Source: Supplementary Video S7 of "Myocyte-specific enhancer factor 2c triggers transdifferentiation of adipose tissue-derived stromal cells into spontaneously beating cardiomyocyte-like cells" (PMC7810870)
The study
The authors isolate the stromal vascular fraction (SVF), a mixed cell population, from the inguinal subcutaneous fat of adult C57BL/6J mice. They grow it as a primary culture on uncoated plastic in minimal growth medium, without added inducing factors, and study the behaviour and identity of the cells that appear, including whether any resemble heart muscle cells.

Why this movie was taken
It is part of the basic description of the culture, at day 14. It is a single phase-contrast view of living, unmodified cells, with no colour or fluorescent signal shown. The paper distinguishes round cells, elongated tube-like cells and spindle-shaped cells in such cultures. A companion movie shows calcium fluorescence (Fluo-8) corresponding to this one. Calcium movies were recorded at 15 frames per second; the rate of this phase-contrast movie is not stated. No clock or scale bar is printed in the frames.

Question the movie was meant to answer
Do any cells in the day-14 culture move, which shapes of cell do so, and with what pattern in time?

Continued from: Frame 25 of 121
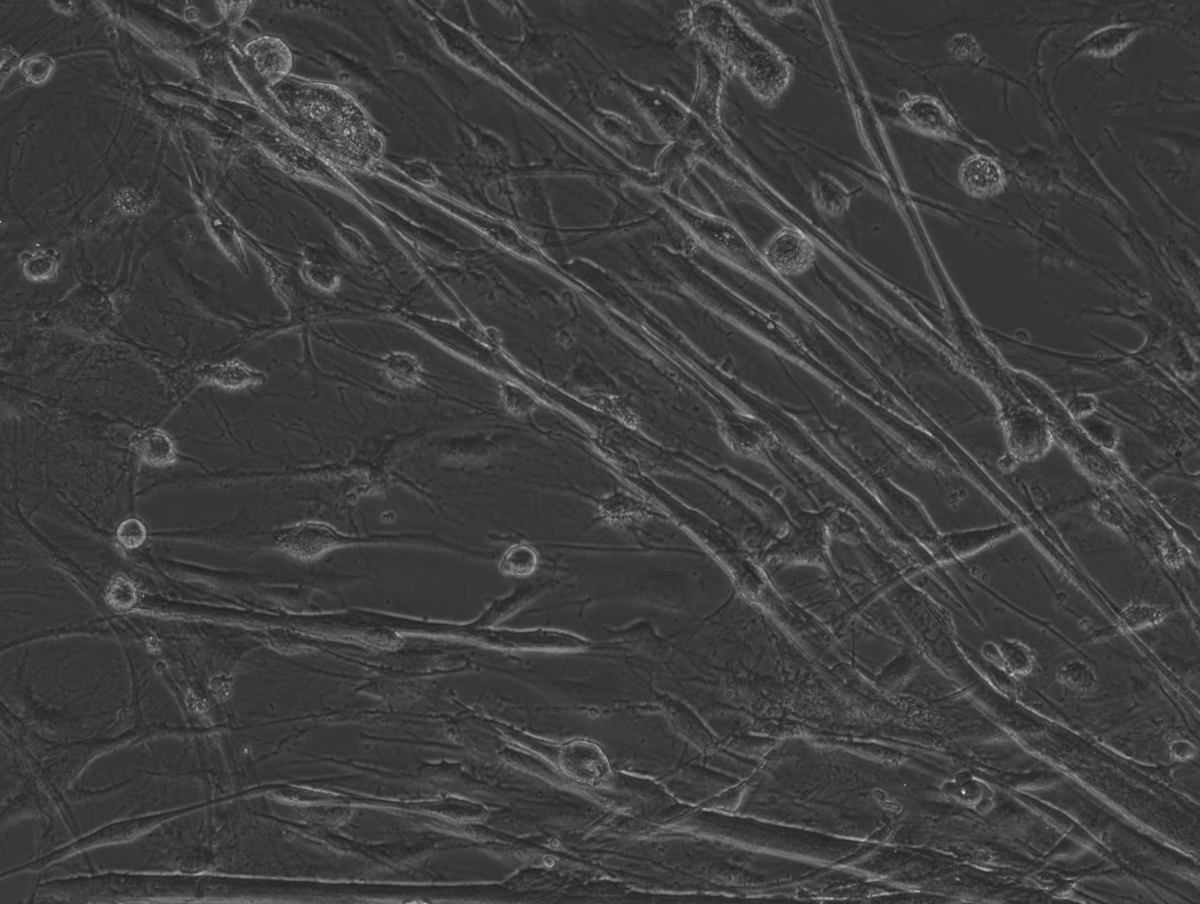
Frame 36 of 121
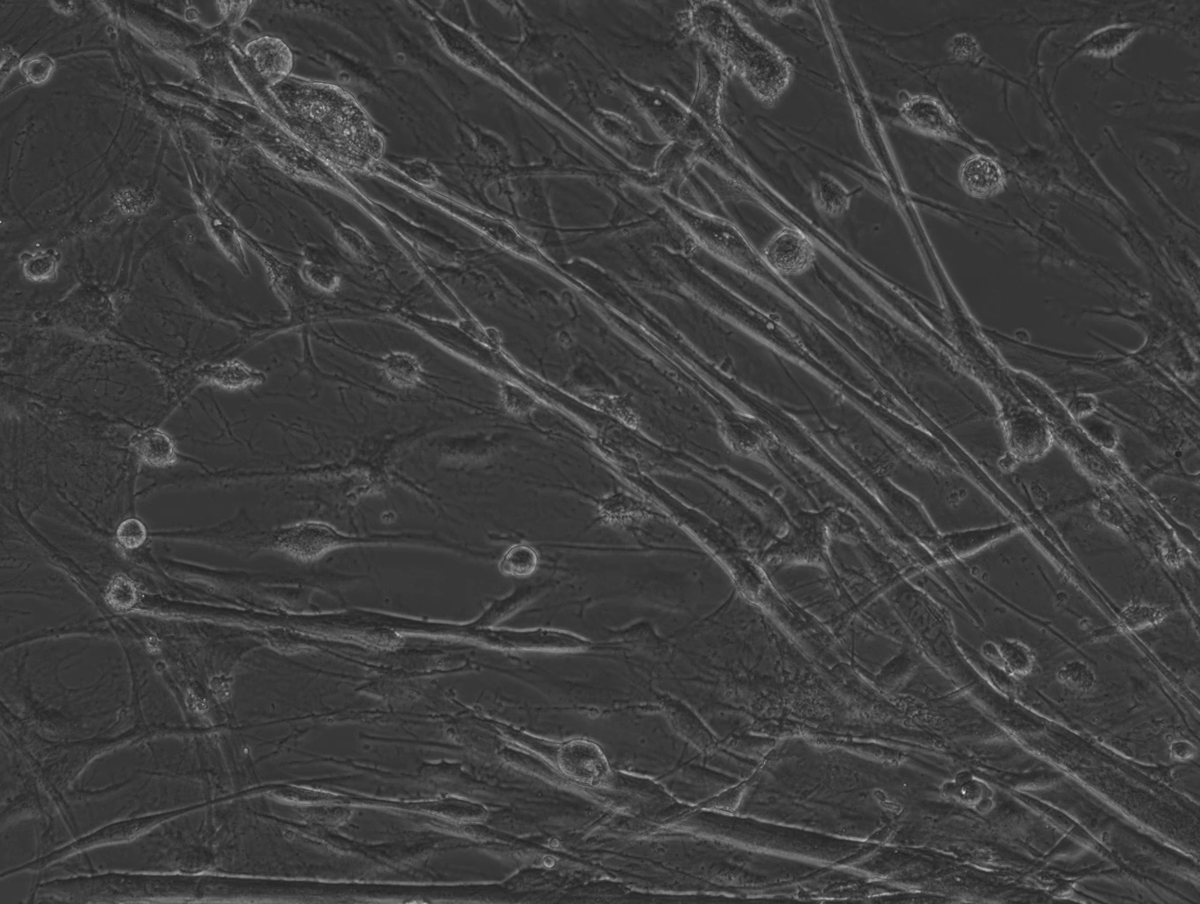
The head tube rests for several frames and then beats a third time. From about frame 27 it holds its length. Between frames 34 and 35 it contracts abruptly, pulling the granular cells on it and the round cell at the head together as before. Nineteen frames separate this from the previous beat, against fourteen earlier, so the activity is repetitive but not strictly regular.

The tube along the outer flank moves one frame later, between frames 35 and 36, and less strongly than before. The lag could mean that excitation spreads from cell to cell or that the flank tube is slower to develop force. The lower-edge tube does not join this time; it simply completes its relaxation, so the earlier joint contraction was not a fixed coupling.

The swollen-body tube stays long until about frame 33, then starts to shorten again near the time of the beat, drawing its attached spindle cell up the bundle.

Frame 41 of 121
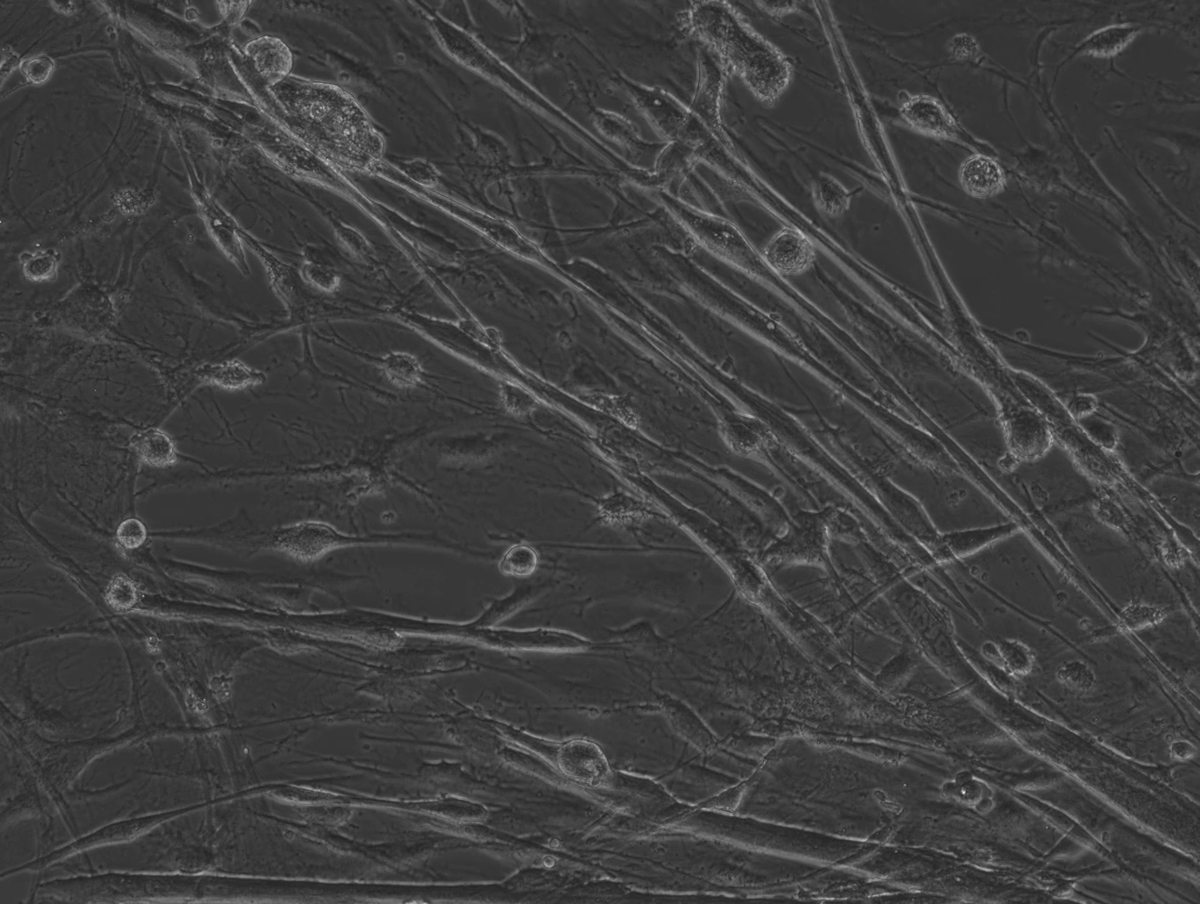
The head tube relaxes from its third beat, most of the way back to its resting length within these five steps. The granular cells on it and the round cell at the head part again. The tube along the outer flank reaches its peak at frame 37 and then gives way slowly, so it again peaks after the head tube and lags behind it in relaxation.

The swollen-body tube moves against them: it continues its slow shortening, and its lower end and attached spindle cell keep creeping up the bundle. A contraction lasting this long is unlike the quick beats of the head tube, and could reflect a sustained calcium rise or a different, slower contractile cell. The lower-edge tube and its round cell are nearly still. At one moment, then, the culture holds tubes at rest, relaxing and shortening, which argues against a single pacemaker driving them all.

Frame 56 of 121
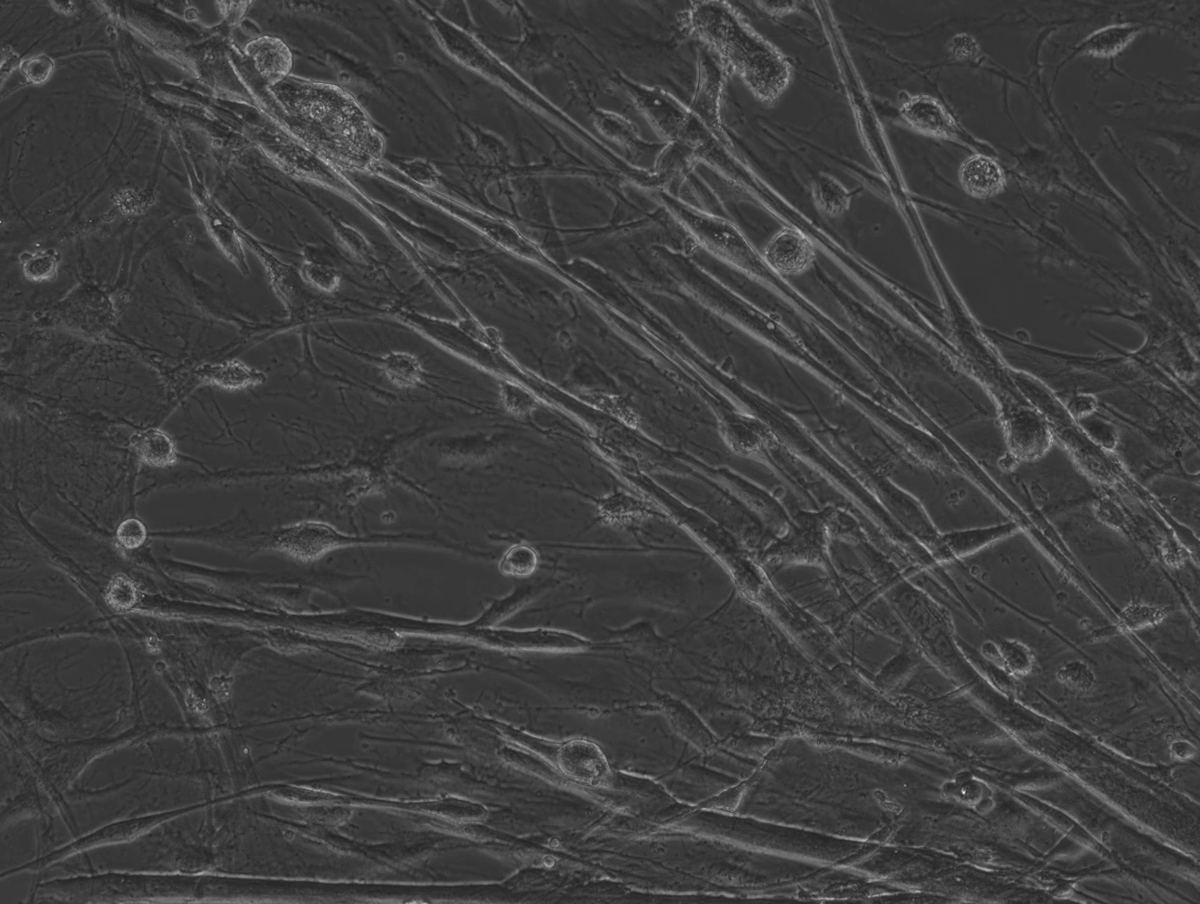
The head tube beats for the fourth time, between frames 50 and 51, sixteen frames after the third, after resting since about frame 45. By frame 56 it has almost fully relaxed. The granular cells on it and the round cell at the head make the same inward and outward excursion as before, so the same cell or chain of cells is probably firing each time.

This beat does not recruit the tube along the outer flank, which stays in its relaxed, slowly lengthening state. That tube therefore follows some beats and not others, and is unlikely to be merely dragged by the head tube. The lower-edge tube again takes no part.

The swollen-body tube completes its slow shortening around frame 51 and then lengthens, its attached spindle cell moving back down the bundle. It took roughly seventeen frames to shorten, about ten times longer than a beat of the head tube takes to develop.

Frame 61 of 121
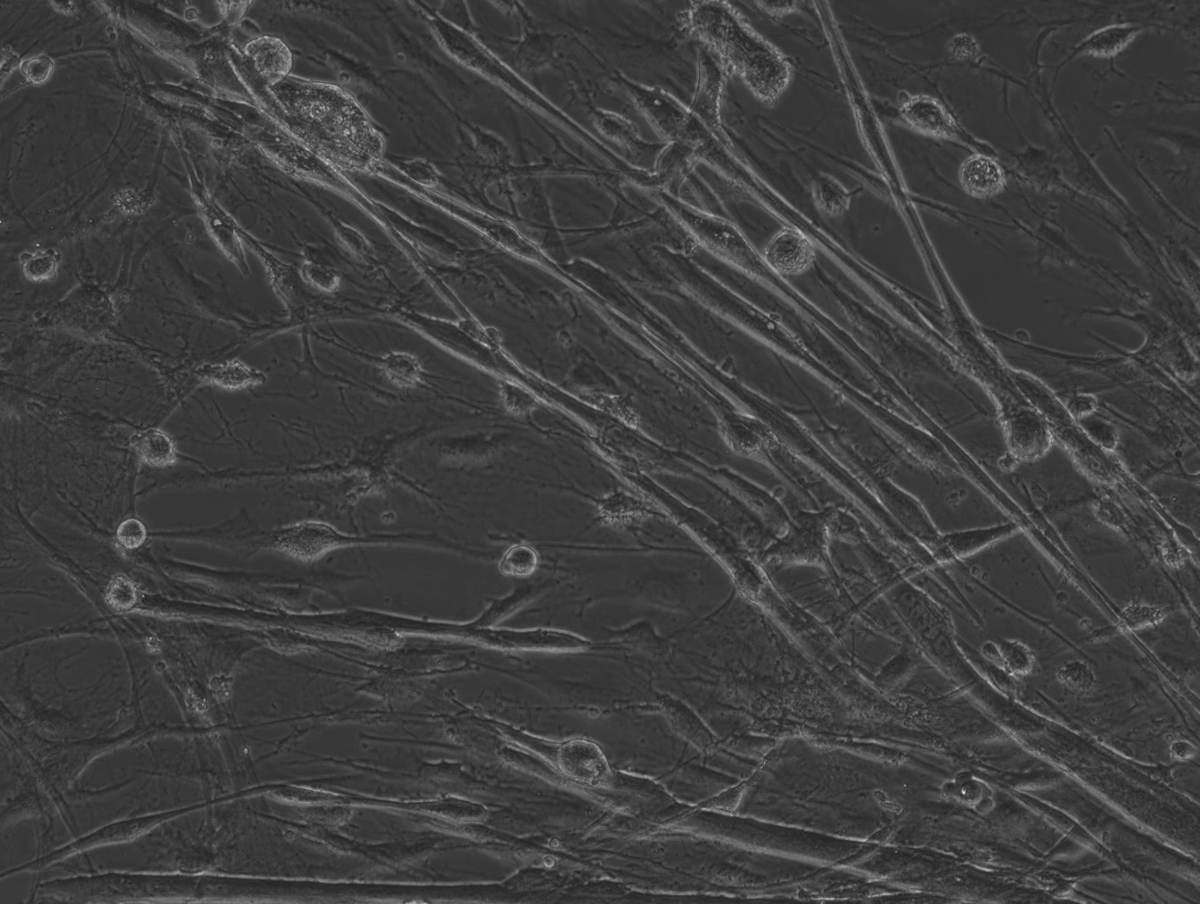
No new contraction begins in these five steps. The head tube has finished relaxing and rests, with the granular cells on it and the round cell at the head back at their usual separation. The tube along the outer flank is also long and almost still, and the lower-edge tube has not moved since its one contraction.

The main change is in the swollen-body tube, which goes on lengthening. Its lower end and the spindle cell attached there travel back down the bundle until the tube is nearly at its full length by frame 61. The spindle cell moves only with this tube, so it is probably being carried and not crawling or contracting by itself.

This gap is a pause between beats, not evidence that the cells cannot contract: the head tube has already rested and resumed repeatedly, with unequal pauses.

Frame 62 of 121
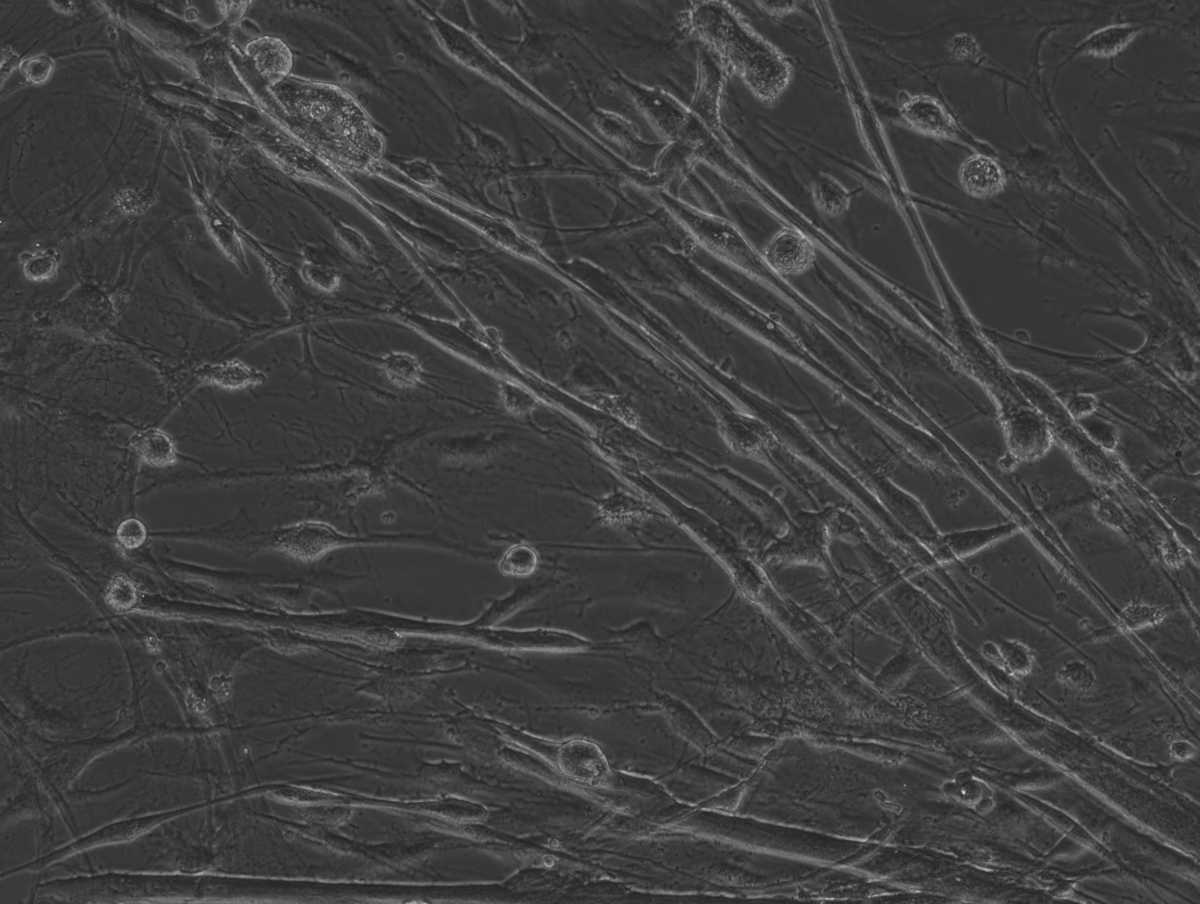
The head tube beats for the fifth time in this single step. The granular cells on it jump towards the head and the round cell there moves down to meet them, so the tube takes up most of its shortening in one frame. The long tubes in the middle of the bundle are pulled towards the head too.

This is only eleven frames after the fourth beat, the shortest pause so far, compared with nineteen before the third. The tube beats repeatedly but unevenly, as a cell with an unstable pacemaker or a spontaneously twitching myotube might.

The tube along the outer flank has barely begun to move, so if it is joining this beat it is late. The lower-edge tube and the round cell on it stay still. Fast onset with a delayed neighbour again suggests that cells in the bundle are at most loosely coupled.

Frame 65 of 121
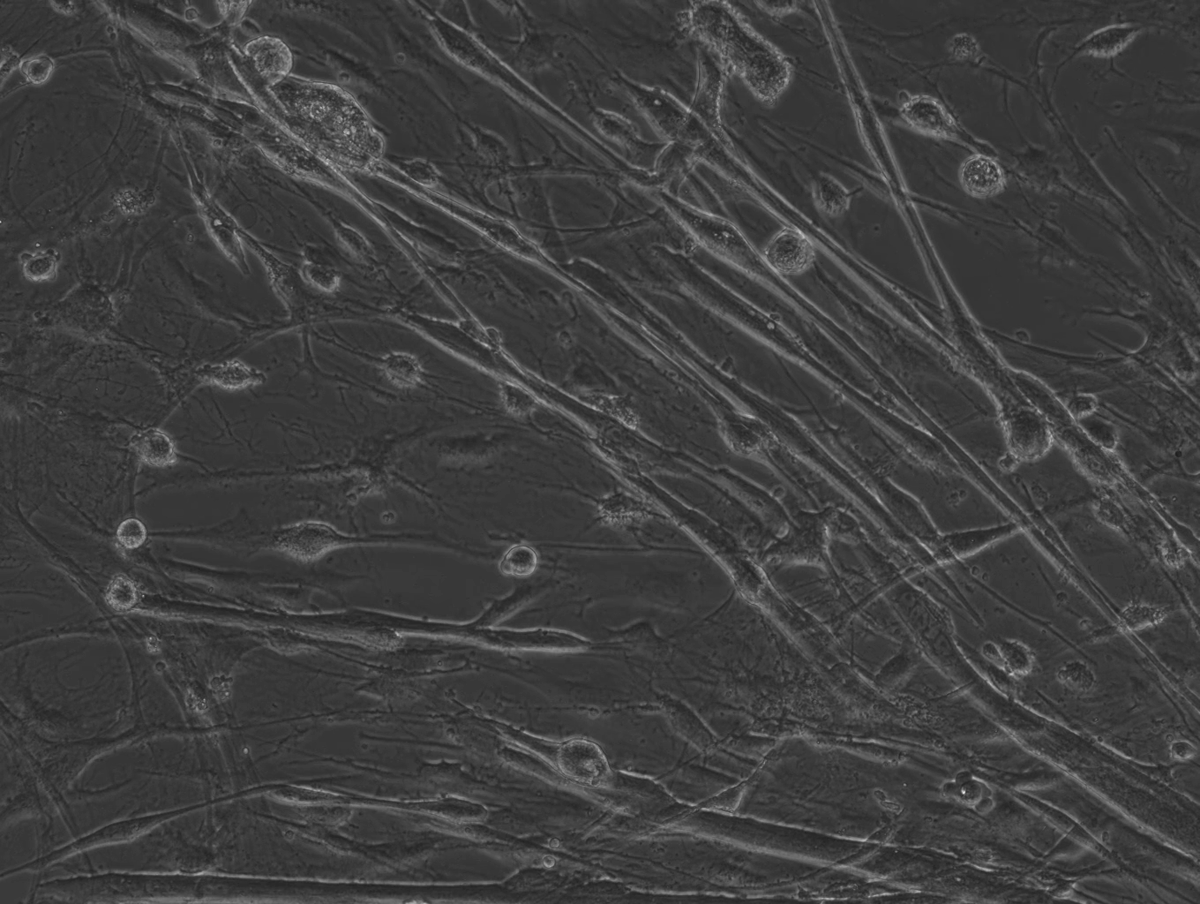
The tube along the outer flank contracts strongly while the head tube is already relaxing. The flank tube bends and draws in over frames 62 to 64, carrying the granular cells attached to it, and starts to give way at frame 65. The thickened part near its lower end moves up as its upper stretch moves down, so the tube itself shortens and is not simply towed.

In the same frames, the head tube recovers most of its length. The flank tube thus peaks about two frames after the head tube has fired. Such a delay would suit excitation passing slowly between neighbours, stretch from one cell triggering the next, or two independent oscillators that happen to meet. The branched cell and the flat, granular cell beyond the tube's lower end are tugged slightly towards it. The swollen-body tube stays long and the lower-edge tube stays at rest.

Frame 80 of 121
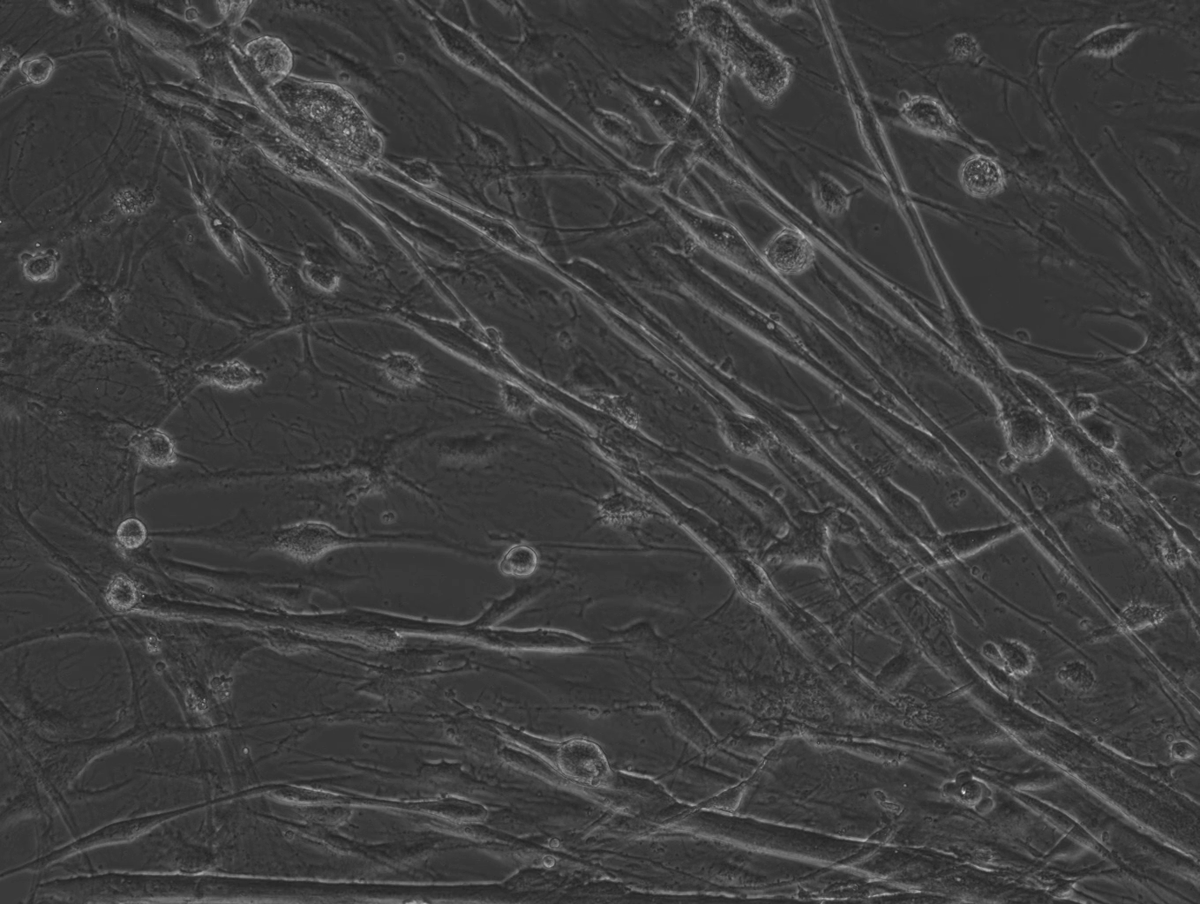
The head tube rests and then beats for the sixth time, between frames 76 and 77, fifteen frames after the fifth. It goes on shortening to frame 78 and has begun to relax by frame 80. The granular cells on it and the round cell at the head converge once more, and the tubes in the middle of the bundle are tugged towards the head.

The tube along the outer flank spends the interval relaxing from its own contraction and does not answer this beat, just as it did not answer the fourth. It therefore responds to only some of the head tube's beats, which would suit partial or failing conduction between them, or a slower rhythm of its own.

The swollen-body tube, which shortened twice earlier, stays long throughout. The lower-edge tube and its round cell remain still, so their single strong contraction has not been repeated.

